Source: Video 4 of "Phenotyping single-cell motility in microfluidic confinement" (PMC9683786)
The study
The authors trap single motile algae in water-in-oil droplets held in shallow circular microwells, film them at high speed for up to an hour, and test how confinement, light and chemicals affect swimming. Two species are compared: Chlamydomonas reinhardtii (two cilia) and Pyramimonas octopus (marine, eight cilia at the front).

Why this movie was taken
It belongs to the light experiments, in which cells were imaged in broad-spectrum white light instead of the red light used for baseline recordings. It shows one wild-type P. octopus cell in a 120 µm diameter trap. Brightfield, no fluorescent marker; the trap is about 30 µm deep, so swimming is mostly in the plane. The three panels are the same individual, labelled 0, 20 and 40 min, played side by side. The printed clock runs from 0.000 to 29.970 s. Recordings were made at 500 frames per second; the movie file shows fewer frames. Scale bar 20 µm.

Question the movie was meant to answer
How does a single confined cell move under white light, and is its movement the same or different at the three timepoints?

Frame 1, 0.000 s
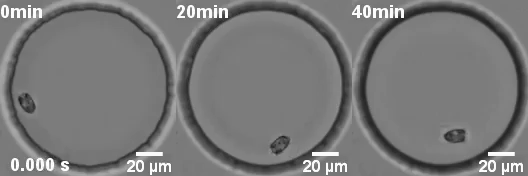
Each droplet holds the same single Pyramimonas octopus, a marine green alga that swims with eight cilia rooted in a pit at its front end. Dynein motors bend these cilia, and their coordination sets the gait. Earlier work on this species describes three behaviours: long rests with the cilia still, forward runs with a breaststroke-like beat in which cilia work in opposed pairs, and brief "shocks" in which all the cilia are thrown forward and the cell jerks backward. Calcium signalling probably helps control these switches, as it does in Chlamydomonas. The chloroplast absorbs white light, so photosynthesis or photoreceptor signalling could alter how often the cell runs. The experiment asks whether it does, and whether any effect lasts, adapts or fades over 40 minutes.

At the start of each recording the cell is intact, an oval about 16 µm long with dark internal texture, probably chloroplast and storage granules. At 0 min it lies beside the wall with its long axis along it, at 20 min it is near the wall but tilted to it, and at 40 min it sits about 20 µm inward. The cilia are not resolved, so front and rear are uncertain, and one frame cannot tell resting from swimming.

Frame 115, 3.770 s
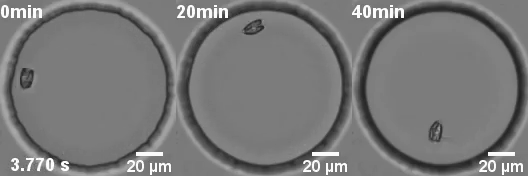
At 0 and 20 min the alga runs, its beating cilia carrying it about 4.1 and 2.5 net clockwise laps near the wall, at roughly 310 and 210 µm/s; at 40 min it rests. The notched, broader end, probably the ciliary pit, leads. The wall probably guides the cell by ciliary contact and near-wall flow.

At 20 min the run breaks off near 1.4 s. The cell slips about 6 µm backward and defocuses, covers some 40 µm counterclockwise in 0.13 s, then turns again beside the wall and is running clockwise by 1.77 s. A shock, which reorients this species in under 100 ms (PMC7616082), probably caused the first turn, although the cilia are unresolved.

At 40 min the cell stays within 1 µm for about 3.7 s. Then, in under 0.1 s, it jerks about 15 µm away from the side its notched front had faced and turns about 90°, with a faint filament beside it, probably a cilium. Such a rearward jerk fits a shock, with which runs from rest begin in earlier work (PMC7616082). The rest fits reduced motility, but is too short to blame on light.

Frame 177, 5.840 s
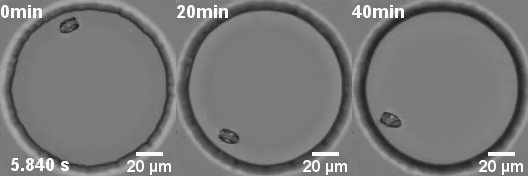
By now the alga is running at all three timepoints: at 40 min the shock-like jerk has passed into a sustained run, so rest there was reversible. In every recording the cell circles clockwise near the wall with its notched, broader end leading, so the ciliary pit is probably at the front, as expected for a breaststroke-like gait.

Over these 2.07 s it completes about 2.2, 1.6 and 1.1 laps at 0, 20 and 40 min, or roughly 300, 220 and 160 µm/s. At 0 and 20 min the pace is steady, but at 40 min it is already fading, from about 175 to 140 µm/s. Lower beat frequency or weaker strokes could cause this slowing, perhaps through light, fatigue or droplet chemistry. At 40 min defocusing in the first part of the run shows depth excursions, so near-surface drag may contribute. The shared direction could reflect an intrinsic ciliary bias or chance persistence along the wall.

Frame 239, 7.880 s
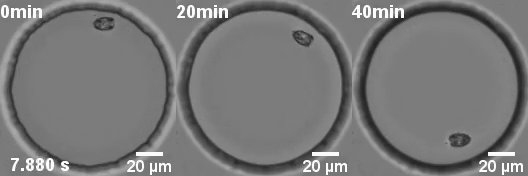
The alga keeps running at all three timepoints, with no rest, reversal or change of circling direction evident, and the notched end still leads. At 0 and 20 min its gait is steady: it completes about 2.1 and 1.5 clockwise laps in 2.04 s, roughly 300 and 210 µm/s, close to its earlier pace. At 40 min it manages only 0.8 lap and loses speed within the run, from about 130 to 90 µm/s. Its ciliary drive may be weakening, or drag rising near the trap floor or ceiling; it has not yet stopped.

The body stays several micrometres inside the wall, which refines the earlier steric-contact idea: contact, if any, is probably through the splayed cilia, with near-wall flow helping. The notch and lengthwise pale bands open and close between views, suggesting that the cell rolls about its long axis as it swims. Such rolling normally sweeps an alga's eyespot or photoreceptors through the light, though no steering response is visible here.

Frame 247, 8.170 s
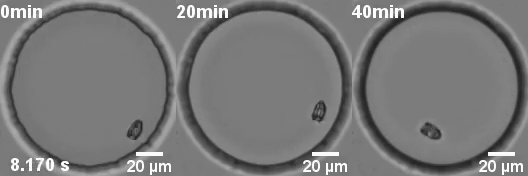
The alga keeps running forward at all three timepoints, and its speed still ranks 0 > 20 > 40 min. In 0.29 s it travels clockwise about 100 µm at 0 min, 60 µm at 20 min and 22 µm at 40 min, or roughly 340, 205 and 75 µm/s. At 0 and 20 min the pace is nearly even throughout, as expected from sustained ciliary beating rather than a shock.

At 40 min the cell also drifts 7-8 µm farther from the side wall without speeding up, so drag from that wall is unlikely to explain its slowness. Weaker ciliary drive or drag from the floor or ceiling remains possible. Its path still curves away from the wall, hinting at an intrinsic turning bias, perhaps from uneven strokes.

At 20 min the body changes from a broad, notched view to a narrower one with lengthwise pale bands within 0.1 s. This supports rolling, but the lobed front typical of Pyramimonas can repeat similar views, so the roll rate is unclear.

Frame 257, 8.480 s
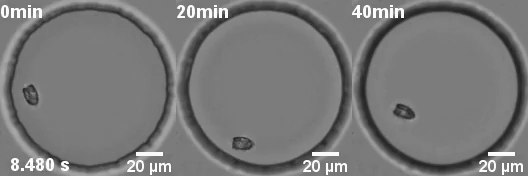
The alga keeps running forward at all three timepoints, and its paths now suggest that the wall, more than a fixed turning bias, sets its circling. At 0 min it turns beside the wall, cuts inward to about 20 µm from it, then runs almost straight back outward. This fits ciliary contact or near-wall flow redirecting the cell, followed by a straight run.

At 40 min, about 25 µm from the wall, its path is nearly straight and bends slightly toward the wall. This weakens my earlier suggestion that uneven strokes give it an intrinsic turn. At 20 min it stays closer to the wall and follows it.

Over 0.31 s the cell averages about 310, 210 and 80 µm/s at 0, 20 and 40 min. At 40 min the slow run persists without stopping, so reduced propulsion does not by itself mean a return to rest. The broad, notched end still leads, with no backward jerk to indicate a shock.

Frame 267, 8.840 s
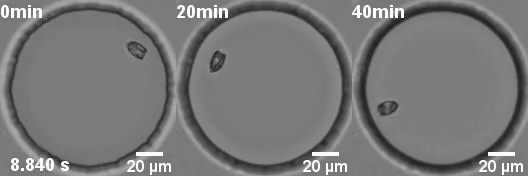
The alga's runs continue at 0 and 20 min, but at 40 min its forward drive no longer carries it far as it meets the wall. There it slows from about 60 to 20 µm/s within 0.36 s and swings roughly 35° counterclockwise, leaving its broad front almost head-on to the wall and only a few micrometres away. Its cilia are probably now touching the wall or working against near-wall drag; an active turn or further weakening of the stroke is also possible. It shows no backward jerk, so a shock is unlikely. This turn opposes its usual circling direction, further weakening the idea of a fixed clockwise bias.

At 0 min the cell again turns beside the wall, cuts inward to about 22 µm from it, then heads out, averaging 310 µm/s. At 20 min, at about 200 µm/s, it also turns by the wall and begins to leave it. Repeated turns beside the wall support redirection there. A faint fringe at the leading end at 20 min is probably its cilia, though their beat is unresolved.

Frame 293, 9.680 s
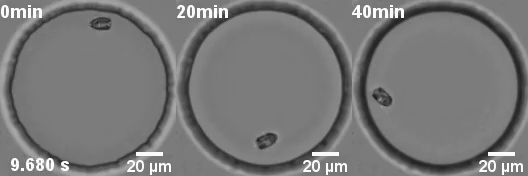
At 40 min the alga stalls against the wall, pivots, and then creeps away along it, so its cilia are weakly propulsive but probably not at rest. For about 0.4 s its body hardly moves, then it travels about 9 µm clockwise at 20-30 µm/s. Meanwhile its front swings roughly 60° clockwise, undoing the earlier opposite turn. Around 9.17 s the body looks shorter and rounder, suggesting that it pitches in depth as it turns. Thermal motion is far too weak to turn a cell this size so quickly; uneven ciliary strokes or cilia pushing on the wall could do it. Faint filaments beside the body and, at 9.57 s, one reaching from the front toward the wall are probably cilia. There is no backward jerk to suggest a shock.

At 0 and 20 min the runs continue clockwise at about 300 and 200 µm/s, with no comparable stall as the cell follows the wall. Faster propulsion may carry it through wall encounters that nearly stop it at 40 min.

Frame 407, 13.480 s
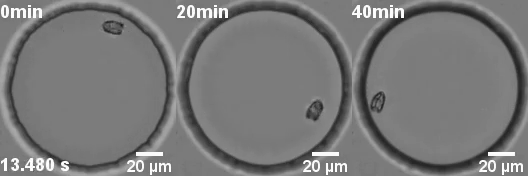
At 40 min the alga's escape along the wall fails: its front swings back toward the wall and past it, reversing its heading. Over 3.8 s the notched end turns counterclockwise by about 120°, facing the wall squarely for about 0.6 s before pointing along it the other way. The body slides only about 8 µm in this new direction, at 2-4 µm/s, so propulsion is nearly lost. Such steady turning still far exceeds thermal rotation, so weak or uneven ciliary strokes, or cilia pushing on the wall, probably drive it; slow droplet flow turning a nearly resting cell is another possibility. The gradual reorientation shows no sign of a shock.

At 0 and 20 min the alga keeps running, completing about 4.0 and 2.8 clockwise laps with its front leading. At roughly 310 and 200 µm/s, the pace has hardly changed since the early laps. The cell can therefore sustain either speed for many seconds, so their difference is not a momentary fluctuation, although light is not shown to cause it.

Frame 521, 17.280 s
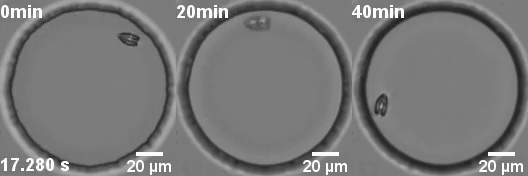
At 20 min the alga interrupts its run with a shock-like reversal. It keeps about 190 µm/s until 16.57 s, even crossing within 18 µm of the trap centre without stopping. Then, in 0.05 s, it jerks about 16 µm backward, faster than 300 µm/s, and its notched front swings from clockwise to face the wall, with faint filaments, probably cilia, beside it. It runs about 20 µm counterclockwise, turns sharply again between 16.77 and 16.84 s, and leaves clockwise at about 200 µm/s, defocused beside the wall at the end. The abrupt rearward jerk matches the shock known in this species, lasting under 100 ms (PMC7616082). In other work, touching a cilium can trigger one (PMC7616082), so wall contact is possible here, as is a spontaneous shock.

At 0 min the running gait is unchanged, about 4.1 clockwise laps at roughly 300 µm/s.

At 40 min the cell is close to rest: over 3.8 s it drifts 3-4 µm along and slightly away from the wall, near 1 µm/s, and turns only about 4°. The turn could be thermal, but the drift exceeds expected diffusion, so slow droplet flow or residual ciliary motion may add to it. Whether the cilia are still is not resolved.

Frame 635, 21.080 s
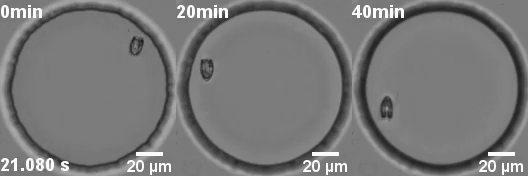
At 0 min the alga reverses its circling in a sudden turn that looks like a shock. At 18.17 s its notched front faces clockwise; 0.05 s later it has swung by about 135° and the body has moved about 7 µm back, while still about 17 µm from the side wall. About 2.9 counterclockwise laps follow at roughly 285 µm/s, near the earlier pace and front first. A shock, which throws the cilia forward and reorients this species in under 100 ms (PMC7616082), explains this better than gradual steering along the wall, although the ciliary beat itself is not resolved. Because the cell then follows the wall equally well the other way round, its long clockwise persistence probably came from wall-following rather than a fixed ciliary bias.

At 20 min clockwise running continues without interruption, about 2.8 laps at 210 µm/s.

At 40 min the near-rest continues. The cell drifts 4-5 µm, mostly sideways and away from the wall, turning about 10°. Because a forward beat would drive it along its axis, slow droplet flow or residual, uneven ciliary motion is more likely.

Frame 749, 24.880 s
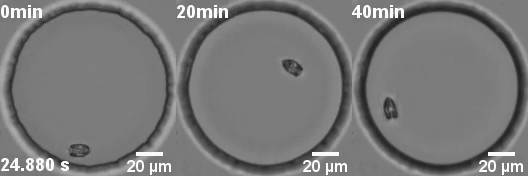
At 0 min the alga runs head-on into the wall and stalls there before turning back to clockwise circling. It completes about 1.1 more counterclockwise laps, and at 22.24 s its notched front points straight at the wall. For about 0.3 s it barely advances, slipping some 9 µm sideways, and its outline shrinks to a circle by 22.48 s, as expected if it pitches nearly end-on in depth. By 22.57 s it lies along the wall facing clockwise, and about 2.5 laps follow near 300 µm/s. The turn is too slow for a typical shock; beating cilia pushing against the wall probably swung it round.

At 20 min the cell slows within a clockwise run, from about 190 to 100-130 µm/s, and ends 25 µm from the trap centre, front still leading. It is slow away from the side wall, so weaker ciliary drive or swimming in depth is more likely than side-wall contact.

At 40 min near-rest continues, with about 3 µm of sideways drift and 10-15° of turning. The cell keeps nearly the same notched view, so rolling has almost stopped too, as expected if ciliary beating drives it.

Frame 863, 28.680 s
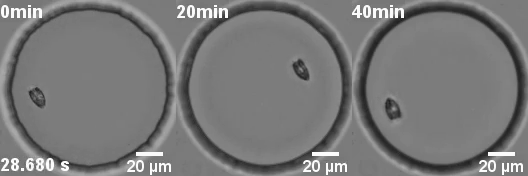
At 20 min the alga switches from running to rest without reaching the side wall, by slowing, pitching in depth and stopping. Its front leads until about 25.17 s, when it stands almost end-on, a round outline ringed by several small dark spots, probably cilia seen in cross-view. It stays so for about 0.4 s, then tips back into the plane with its notched front turned roughly 150° from the earlier heading. It swims front first about 15 µm inward, slowing from 40 to under 5 µm/s by 26.17 s. The turn takes most of a second and has no backward jerk, so it is not a shock; the cilia probably wound down while steering, perhaps against the floor or ceiling. Runs in this species are known to fade into stops gradually, over about 0.6 s (PMC7616082). For the next 2.5 s it moves less than 1 µm and holds its heading, as expected if the cilia are quiescent, though sticking is possible.

At 0 min it completes about 4.2 clockwise laps near 310 µm/s. At 40 min near-rest continues, with 1-2 µm of drift. Rest is therefore not unique to 40 min, and these short records cannot assign it to light.

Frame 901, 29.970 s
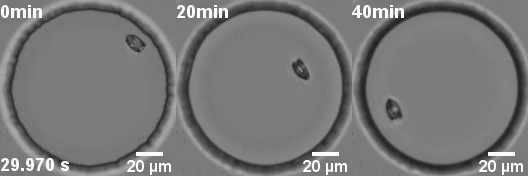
At the end, the alga still runs at 0 min but rests at 20 and 40 min. At 0 min it completes about 1.4 clockwise laps in 1.29 s, still near 300 µm/s. At 29.77 s its notched front is angled into the wall; 0.2 s later it has travelled more than 60 µm and turned about 100° clockwise. This fits redirection by the wall during sustained ciliary beating.

At 20 min the cell has now held position and heading for about 3.8 s, and at 40 min it moves less than 1 µm. Both bodies keep their shape and hardly roll, consistent with quiescent cilia rather than obvious cell damage. The 40 min rest-to-run switch shows that rest can be reversible, and running there after the 20 min stop argues against permanent sticking.

Overall, this individual's runs become slower and rest more prominent. Light, fatigue, droplet chemistry or ordinary switching could explain that; one cell and three short records cannot separate them.

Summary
Pyramimonas octopus swims by dynein-driven beating of eight cilia at its notched front. In these droplets, running cilia carry the cell around the trap, the wall guides it, and sudden shock-like jerks or slower wall turns reset its heading.

At 0 min the alga runs almost without pause, at about 300 µm/s. It circles clockwise, reverses abruptly at 18.2 s in a shock-like turn, stalls head-on at the wall for about 0.3 s near 22.4 s, and leaves clockwise again.

At 20 min it runs at about 200 µm/s, with brief reversals near 1.5 and 16.6 s, the second a clear backward jerk. It slows from about 23 s, pitches end-on near 25.3 s and rests from about 26.2 s.

At 40 min it rests for 3.7 s, jerks backward, then runs. The run fades steadily from about 175 µm/s to below 100 µm/s by 7.88 s and ends at the wall near 9 s. The cell pivots until about 13.5 s and stays near rest to the end.

Changing body views suggest rolling while it runs. The ciliary beat is unresolved, so shocks are inferred from the backward jerks and turns completed in about 0.05 s.

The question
The movie answers partly. Movement clearly differs between the three records: the cell runs essentially all of the 30 s at 0 min, about 86% at 20 min and about 18% at 40 min, and its runs are slower each time. Frames from 3.770 to 7.880 s show the speed ranking, 8.840 to 13.480 s the 40 min stall and pivot, and 24.880 to 28.680 s the 20 min stop. Wall-following runs, shock-like jerks and rest are shared features. The movie cannot say whether white light causes the change: it shows one cell, three 30 s samples and no red-light record of that cell. In the paper's red-light example of another P. octopus cell in a trap of the same size, the cell mostly rests or creeps along the wall, with only brief runs. So 40 min may be nearer to ordinary behaviour, and 0 min unusually active; white light might boost running at first and then lose its effect. Fatigue, droplet chemistry or differences between cells remain possible.

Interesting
1. Run speed itself falls, so the cell may change its propulsion as well as its switching between run and rest. Confidence is high for the slower runs, low for the cause. Resolving beat frequency and stroke shape in many cells, under red and white light, while tracking depth, would separate weaker beating from drag.

2. Heading changes in two ways: shock-like turns within about 0.05 s, as at 18.2 s (0 min) and 16.6 s (20 min), and slow turns over tenths of a second in which the cell pitches end-on, as at 22.4 s (0 min) and 25.3 s (20 min). Circling then continues equally well in the new direction, favouring wall guidance over fixed ciliary handedness. Confidence is moderate. The full 500 frames per second recordings could show the ciliary beat during each turn, and whether touch triggers the shocks.

3. Starting and stopping are asymmetric: the 40 min run begins with an instant jerk, whereas both runs into rest fade over seconds, with the cell pitching or pivoting at the end. Earlier work found the same contrast in free cells, though with a faster fade of about 0.6 s (PMC7616082). Cilia may shut down gradually or unevenly. Confidence is high for the contrast, low for the mechanism, since depth, wall drag and droplet flow could contribute. High-magnification imaging of individual cilia, with tracer beads and calcium manipulation, would test this.

